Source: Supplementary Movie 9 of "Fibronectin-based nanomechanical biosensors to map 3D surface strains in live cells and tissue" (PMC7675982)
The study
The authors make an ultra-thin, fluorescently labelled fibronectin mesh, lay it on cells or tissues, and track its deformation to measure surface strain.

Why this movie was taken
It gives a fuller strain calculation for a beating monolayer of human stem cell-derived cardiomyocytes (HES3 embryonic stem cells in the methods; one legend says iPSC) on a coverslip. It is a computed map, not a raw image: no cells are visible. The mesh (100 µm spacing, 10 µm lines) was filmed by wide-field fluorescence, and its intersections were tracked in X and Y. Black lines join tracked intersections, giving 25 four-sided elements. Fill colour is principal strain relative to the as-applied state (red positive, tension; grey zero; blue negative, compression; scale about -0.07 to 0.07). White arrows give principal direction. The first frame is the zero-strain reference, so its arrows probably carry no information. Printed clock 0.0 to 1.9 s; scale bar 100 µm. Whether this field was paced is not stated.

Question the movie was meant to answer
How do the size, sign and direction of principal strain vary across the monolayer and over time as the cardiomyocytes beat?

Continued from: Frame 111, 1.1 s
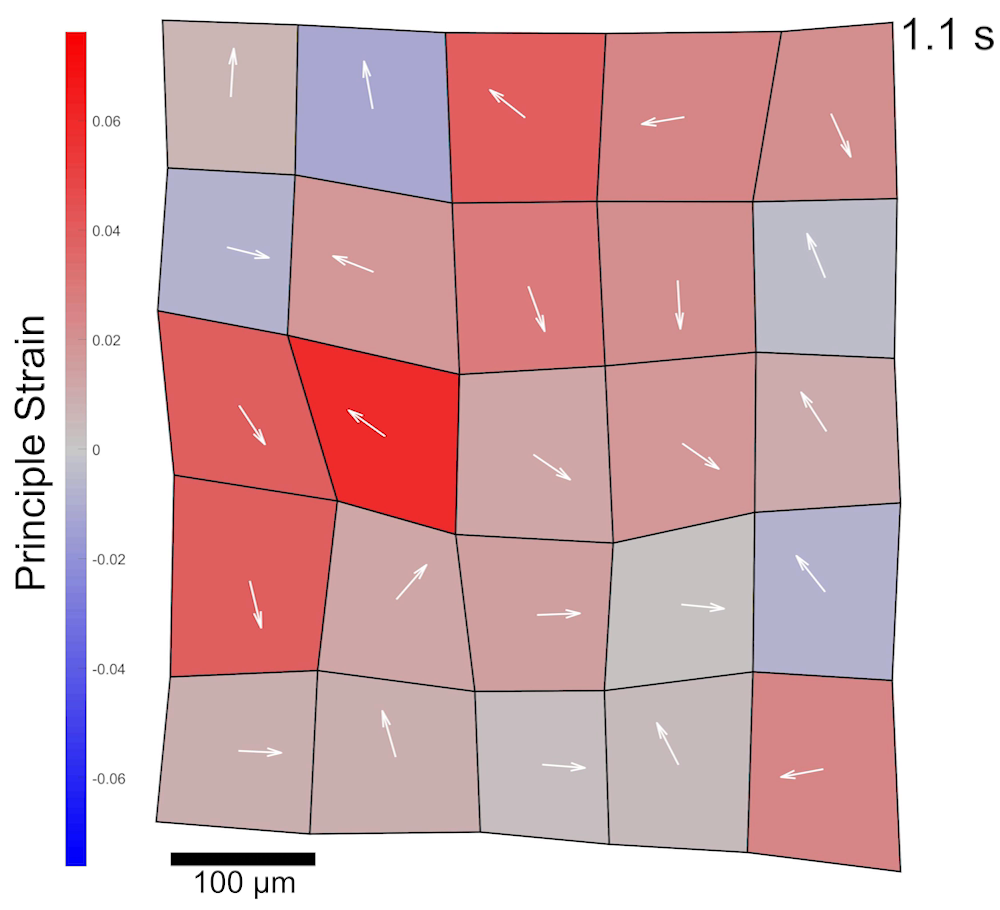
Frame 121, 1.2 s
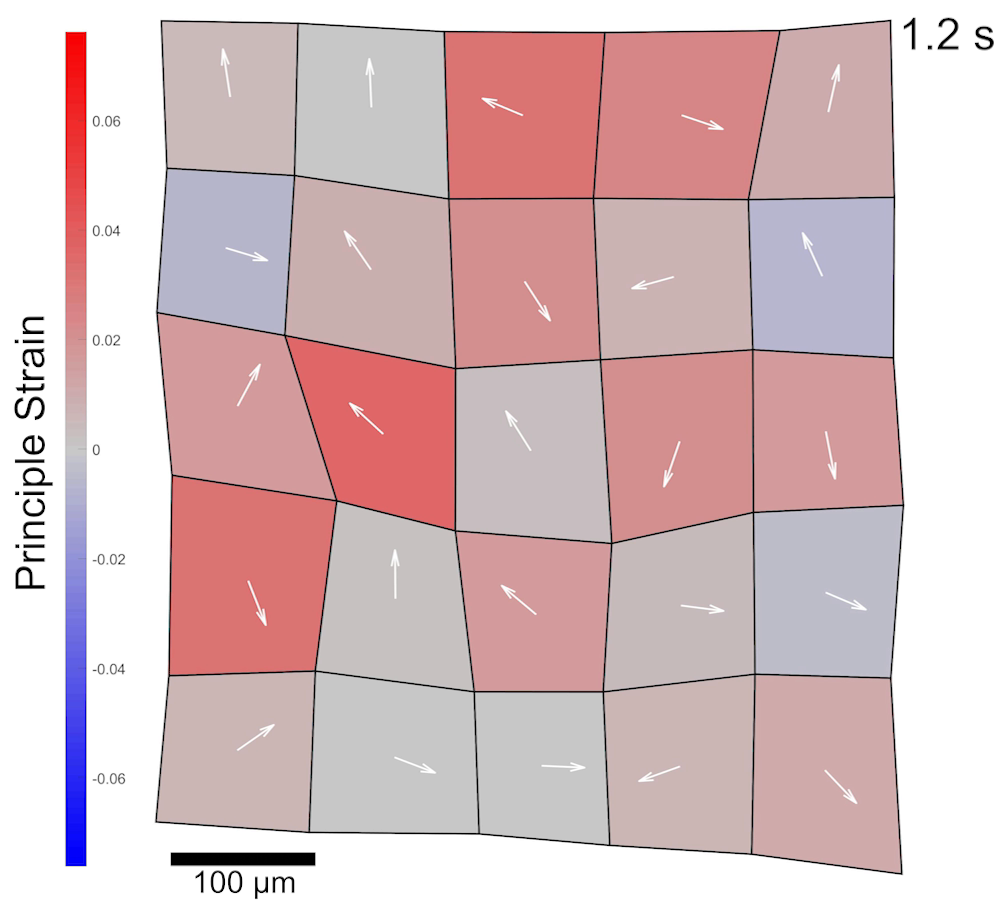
The monolayer is now relaxing broadly: the upper-left myocytes begin to follow the right-hand group in letting go, probably as calcium reuptake outpaces release and crossbridges detach. The patch left of centre falls from about 0.06 to 0.036, and the left-margin patch beside it from 0.04 to 0.017. The inner right-hand patch recovers from almost 4% to about 1% area loss, and the corner below the pair eases to about 0.01. Central junctions move another 3-5 µm away from the right-hand pair, consistent with elastic recoil.

The upper-left margin patch stays near -0.007 and still almost 3% smaller, and the top-row and lower left-margin patches stay near 0.032, repeating the late release seen around 0.5 s. This fits the later activation of the upper-left cells, which probably still load these neighbours. The two patches above the right-hand pair, strongly shortened at the peak, now overshoot to slight lengthwise tension with areas about 1-2% above the start. They overshot similarly at 0.5 s, so brief local recoil, or a pull from cells still contracting, is more likely than noise. One patch beyond them reads about -0.006, near the limit of what tracking can resolve.

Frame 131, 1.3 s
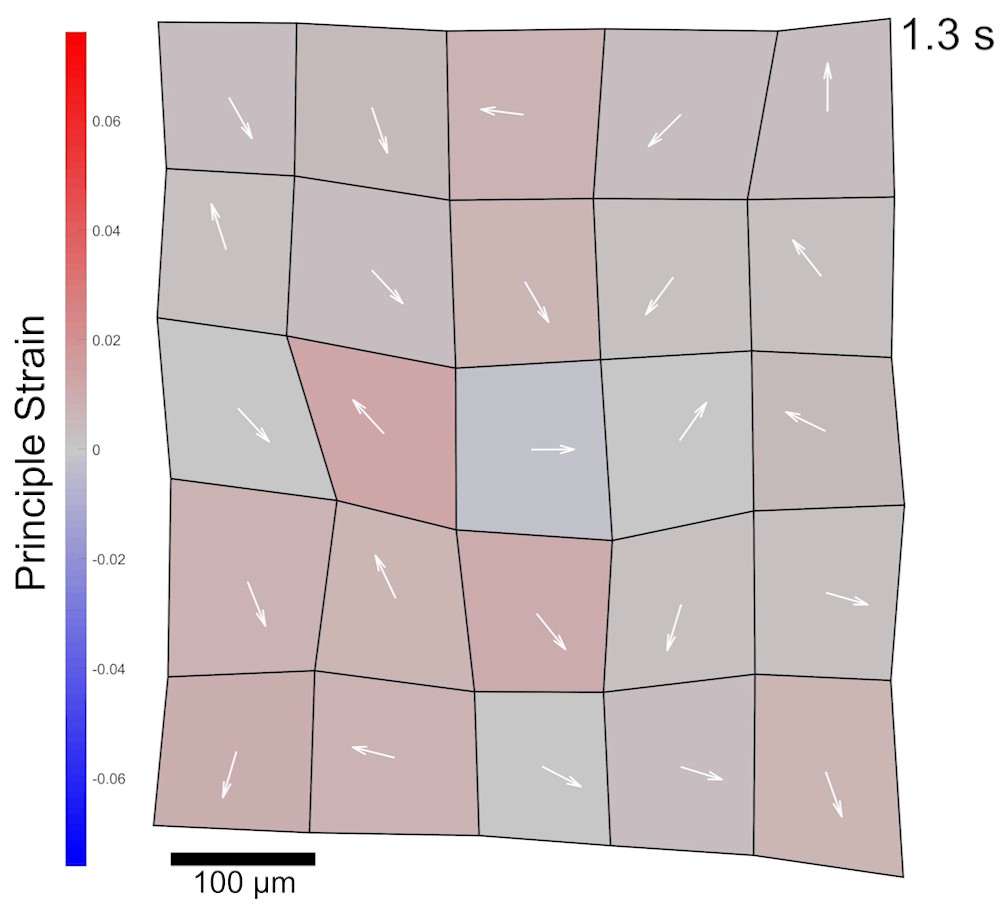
The monolayer has nearly finished its second relaxation: the later-activated myocytes have now probably dropped most of their crossbridge force, and attached neighbours recoil toward their starting shapes. The upper-left margin patch returns from about -0.007 to near zero as its lower outer corner drops some 3-4 µm, and the load it shared fades with it. The patch left of centre falls from about 0.036 to 0.012 along nearly the same axis, while the lower left-margin patch and the top-row stretch fall from about 0.032 to below 0.01. The right-hand pair is near zero.

This repeats the late release around 0.6 s, as expected if the same cells are excited late in every beat. The sheet's total area is within 0.1% of its starting value, which argues against lasting slip of mesh or cells and supports a near-relaxed reference. The tension and slight compression above the right-hand pair vanish in one step, fitting brief recoil. Faint compression at the centre and tension in the bottom-left patches, within about 0.01, are too small to call renewed contraction from strain alone.

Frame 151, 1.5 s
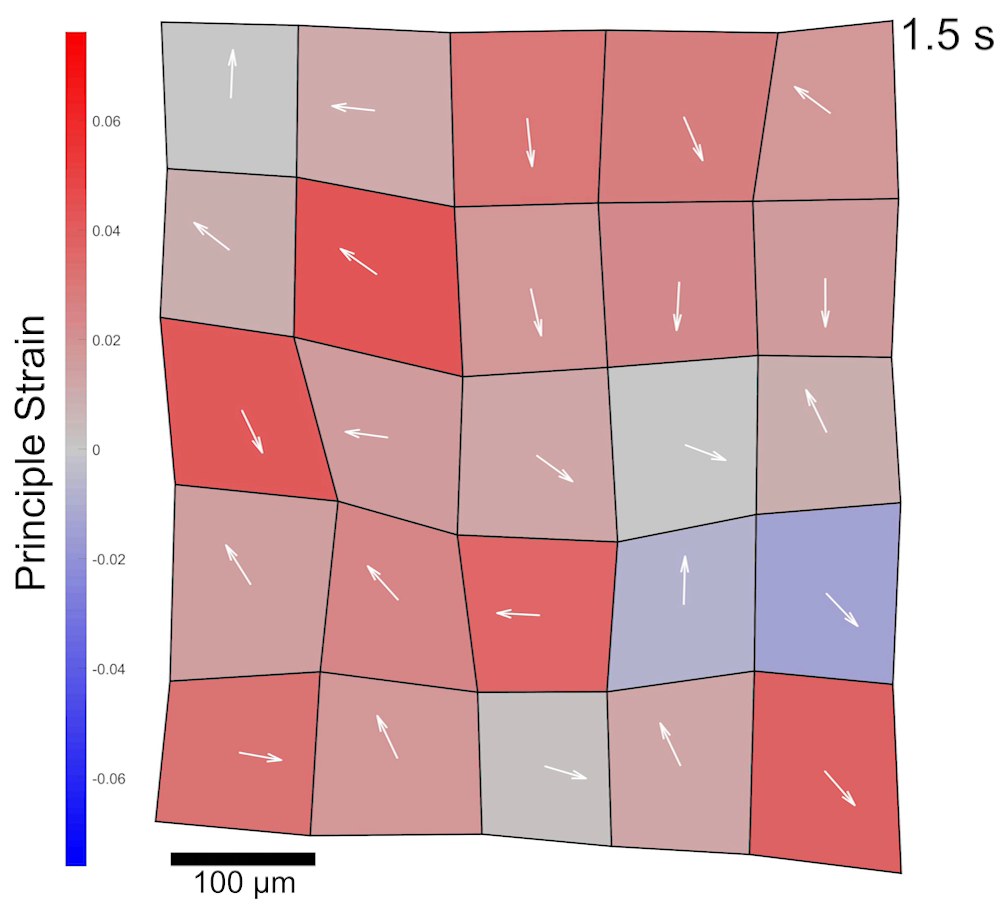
The monolayer starts a third beat about 0.7 s after the second, on the same rhythm of about 90 per minute. By 1.5 s the right-hand pair is compressed once more, the outer patch near -0.015 and its partner near -0.01, and the partner and the patch above the outer member have each lost about 5% of their area. Cells on several sides take up the load: the corner patch below reaches about 0.04, the inward neighbour stretches crosswise to nearly 0.04, and central junctions move about 7 µm toward the pair. The upper-left margin patch still shows slight tension, consistent with those myocytes joining later, as in both earlier beats.

The left-margin cells below it stretch first, from zero to about 0.03 at 1.4 s while most of the sheet is still quiet, as their lower outer corner drops some 3-4 µm. Similar stretch opened the first two beats. In the companion calcium recording, cells just below this patch rise about 0.1 s before cells within it, a sharp step over roughly one element. Early-shortening lower cells therefore probably stretch their late neighbours, although pull from outside the field could contribute.

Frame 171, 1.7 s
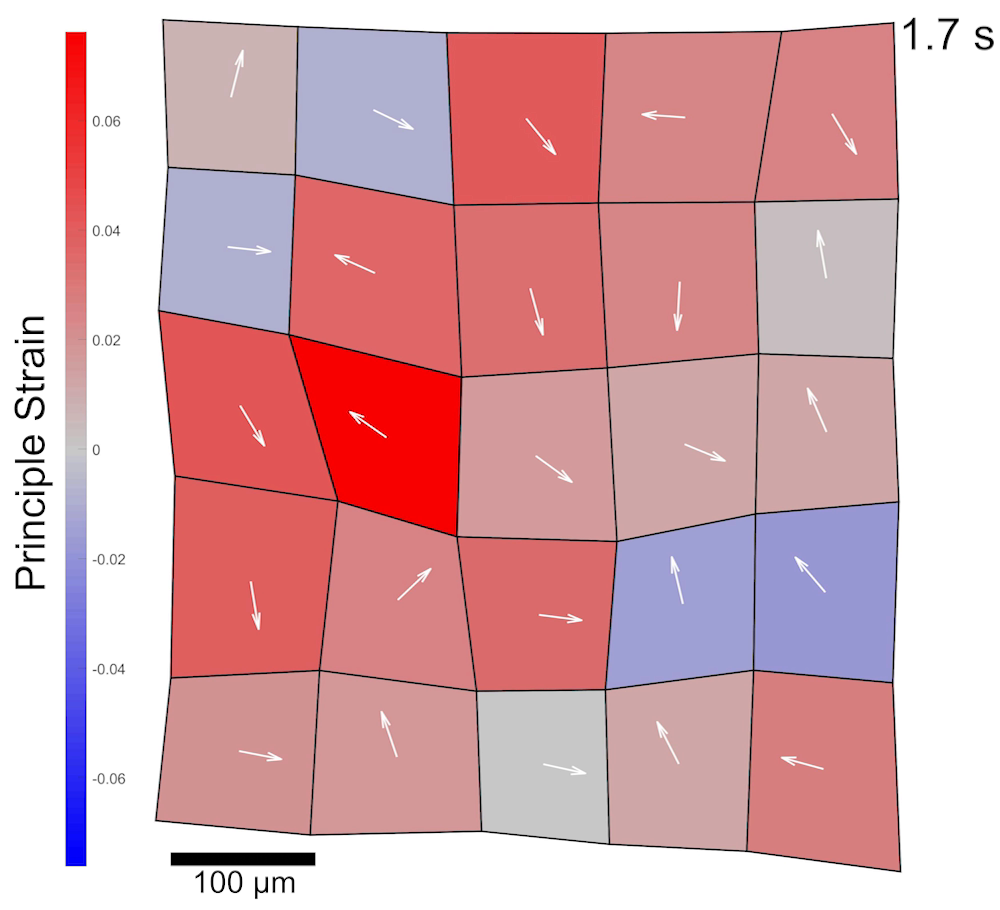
The third beat reaches full load as the upper-left myocytes join the right-hand group, and cells between them are stretched. The upper-left margin patch passes into compression at 1.6 s and its inward diagonal neighbour follows by 1.7 s, both ending near -0.01; the margin patch also led in the first beat. The right-hand pair reads about -0.016 and -0.017, but its inner member shrinks most at 1.6 s, by about 7%, and is already easing at 1.7 s, so the two groups peak a step apart.

The patch left of centre climbs from about 0.015 to the top of the scale. Its upper outer corner moves about 4 µm toward the upper-left group while its inner corners barely shift, so the late rise probably reflects that group's pull against an anchor loaded from the right. Its outline supports only about 0.03 to 0.04 and its area hardly changes, and the mesh is torn alongside it, so the displayed peak probably overstates the stretch. The next margin patch down lengthens to 0.04 as its upper edge is drawn upward.

The corner below the right-hand pair eases from about 0.045 to 0.03, probably because the right side has begun to release.

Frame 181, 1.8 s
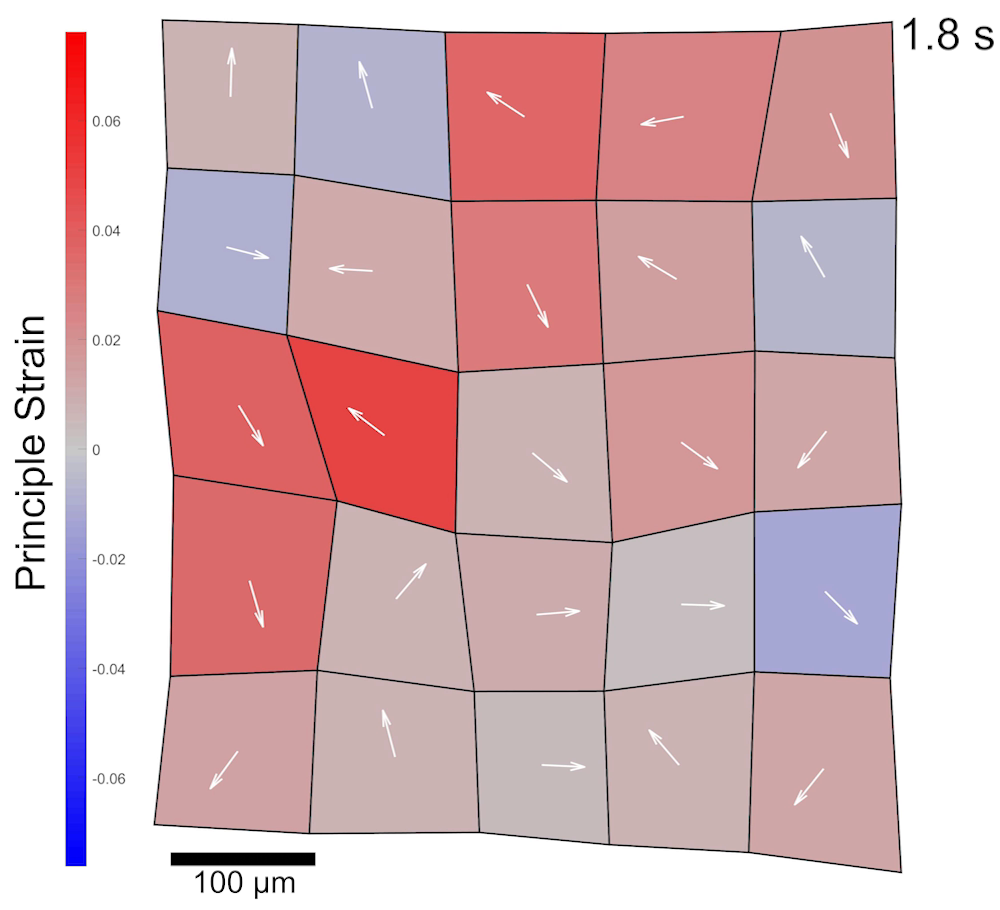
The right-hand myocytes release their third contraction while the upper-left group still holds, the same staggered sequence as around 0.5 s and 1.1 s. The inner member of the right-hand pair returns from about -0.016 to near zero and recovers more than half of its lost area, while its outer partner lags near -0.013. Calcium reuptake is probably winning in the inner patch: in the companion recording, calcium on the right has fallen past half by this phase of the beat and is ahead of that in the upper left.

As that anchor yields, central junctions spring back about 2-4 µm. The patch left of centre drops from the top of the scale to about 0.05, and the one above it from about 0.036 to 0.011. That second patch loses stretch mainly because its inner edge moves while its outer edge shifts less, and it remains about 2% enlarged, favouring a yielding anchor over shortening of its own cells.

The upper-left pair stays near -0.01, and the left margin remains stretched near 0.035. A patch near the right margin above the pair reads -0.007, but its area is recovering from about 3% loss. It is relaxing, and the negative value probably appears because its stretched axis has faded faster.

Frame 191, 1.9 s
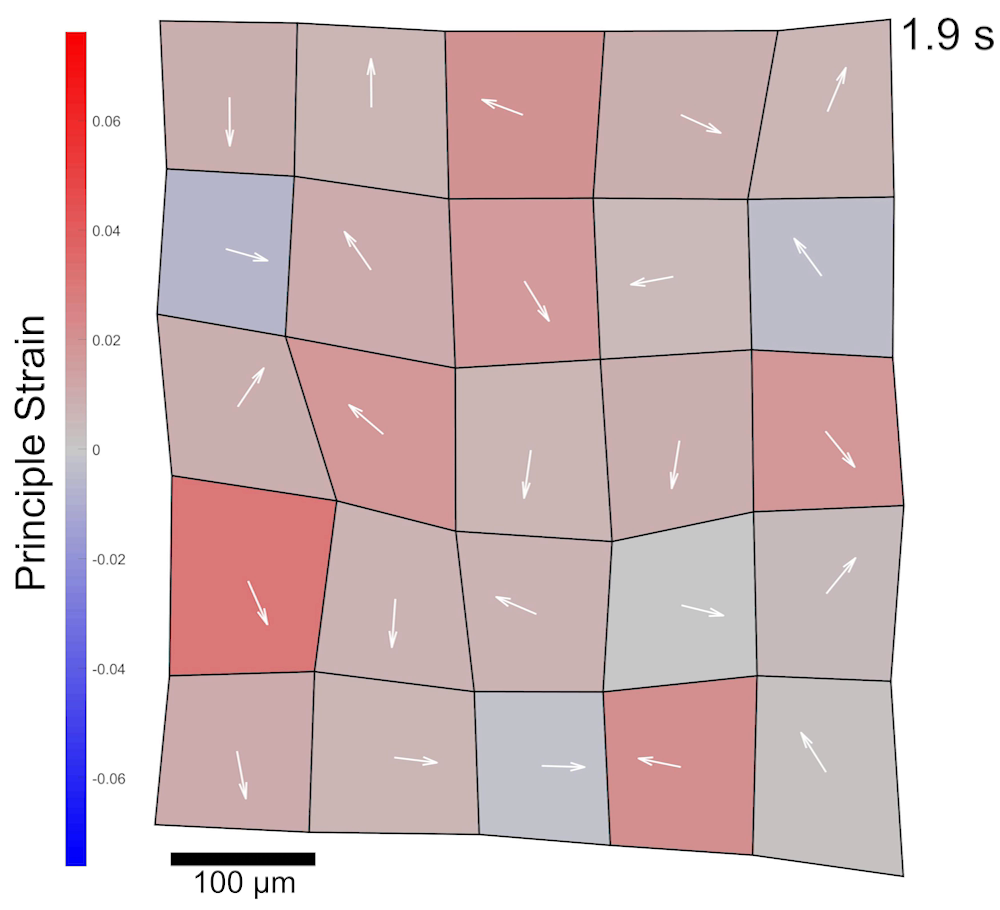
The monolayer is now releasing its third contraction broadly, and the upper-left myocytes again let go after the right-hand ones. The outer right-hand patch returns from -0.013 to just above zero. In the upper-left pair, the inner member passes from about -0.01 to slight tension, while the margin patch still holds near -0.007 and about 2% smaller in area. As the pull fades, the patch left of centre falls from 0.05 to 0.02, and the margin patch beside it from about 0.04 to 0.01. The lower left-margin patch stays near 0.03, releasing late as in both earlier beats.

As the right-hand pair recoils, the junction beneath it springs down and outward about 3 µm. The patch below its inner member stretches crosswise to about 0.02, probably from elastic rebound or pull beyond the field.

The recording ends before full recovery. Across three beats, the sheet shows a repeatable mosaic in which lower and right-hand cells shorten and release first and upper-left cells later. A lag of about 0.1 s in calcium rise between these groups in the companion recording supports staggered activation as a main cause, with local strength, stiffness and attachment probably shaping how the load is shared.

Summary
Cardiomyocytes in this monolayer shorten when calcium activates their sarcomeres. Because they are attached to each other and the coverslip, early or strongly shortening patches stretch others. From a near-relaxed reference at 0.0 s, the sheet goes through three load cycles about 0.67 s apart, near 90 per minute. The companion calcium recording of this field (Supplementary Movie 4) shows one calcium rise per cycle.

In each, the right-hand group contracts first (displayed values to about -0.024; up to about 7% area loss in single patches). An upper-left group follows about 0.1-0.2 s later (near -0.01; about 3% area loss). Cells between them are stretched near 0.4, 1.0 and 1.7 s, with displayed values of about 0.07 left of centre where the outline supports about 0.03-0.04. The right side then releases first, while top-row and lower left-margin patches lose stretch late. Total area falls by about 0.8% at each peak and recovers near 0.7 and 1.3 s, arguing against lasting mesh slip; the third recovery is incomplete at 1.9 s. Calcium rises about 0.1 s later in the upper left than on the right, so staggered activation probably drives much of the sequence.

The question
The movie answers this clearly for the repeating surface pattern, but only partly for contraction itself. Displayed tension and compression coexist through most of each beat, and tension covers more patches. That balance is partly a matter of what is displayed: mostly the larger principal strain near one corner of each element. The mesh outline shows greater shortening along the other axis, and near the peaks more than half of the elements lose area. Loading patterns at 0.2, 0.9 and 1.6 s nearly match, while 0.5 and 1.2 s share a different, relaxing pattern, so strain depends on both place and beat phase. Axes vary among neighbours and rotate within some patches; where strain is weak, direction is unreliable. Out-of-plane motion is untracked, torn mesh lines weaken some elements, and strain gives neither force nor, by itself, active versus passive cells.

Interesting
Left-margin cells stretch before most of the sheet moves, near 0.1, 0.7 and 1.4 s. In the calcium recording they activate about 0.1 s after the cells just below, so early contraction beside them could pull them. Confidence is moderate, because one corner dominates and the field ends there. Faster calcium and strain imaging over a wider field would test this.

Calcium takes about 0.1 s to pass from the lower right to the upper left, under half a millimetre. Paced human stem cell-derived monolayers elsewhere conducted at 13-16 cm/s (PMC10813327), which would take only a few milliseconds. Weak coupling, gaps in the sheet or winding paths could slow it. I am confident in the order, less so in the exact delay, which was pooled over beats filmed at 0.1 s intervals. Contraction need not follow excitation in detail: in other human cardiomyocyte sheets the two orders differed (PMC7511828). Voltage mapping at high speed, with pacing from opposite sides, would separate slow conduction from local differences.

Top-row and lower left-margin patches release late after the first two peaks, and the lower left-margin patch does so again after the third. Because lower left-margin cells are activated early, continued pull from the later upper-left group is a likely reason; slow crossbridge detachment or viscoelastic recoil could add to it. Confidence is moderate that the lag is real, low about its cause. Local sarcomere length, and passive stretch with myosin inhibited, would distinguish these.

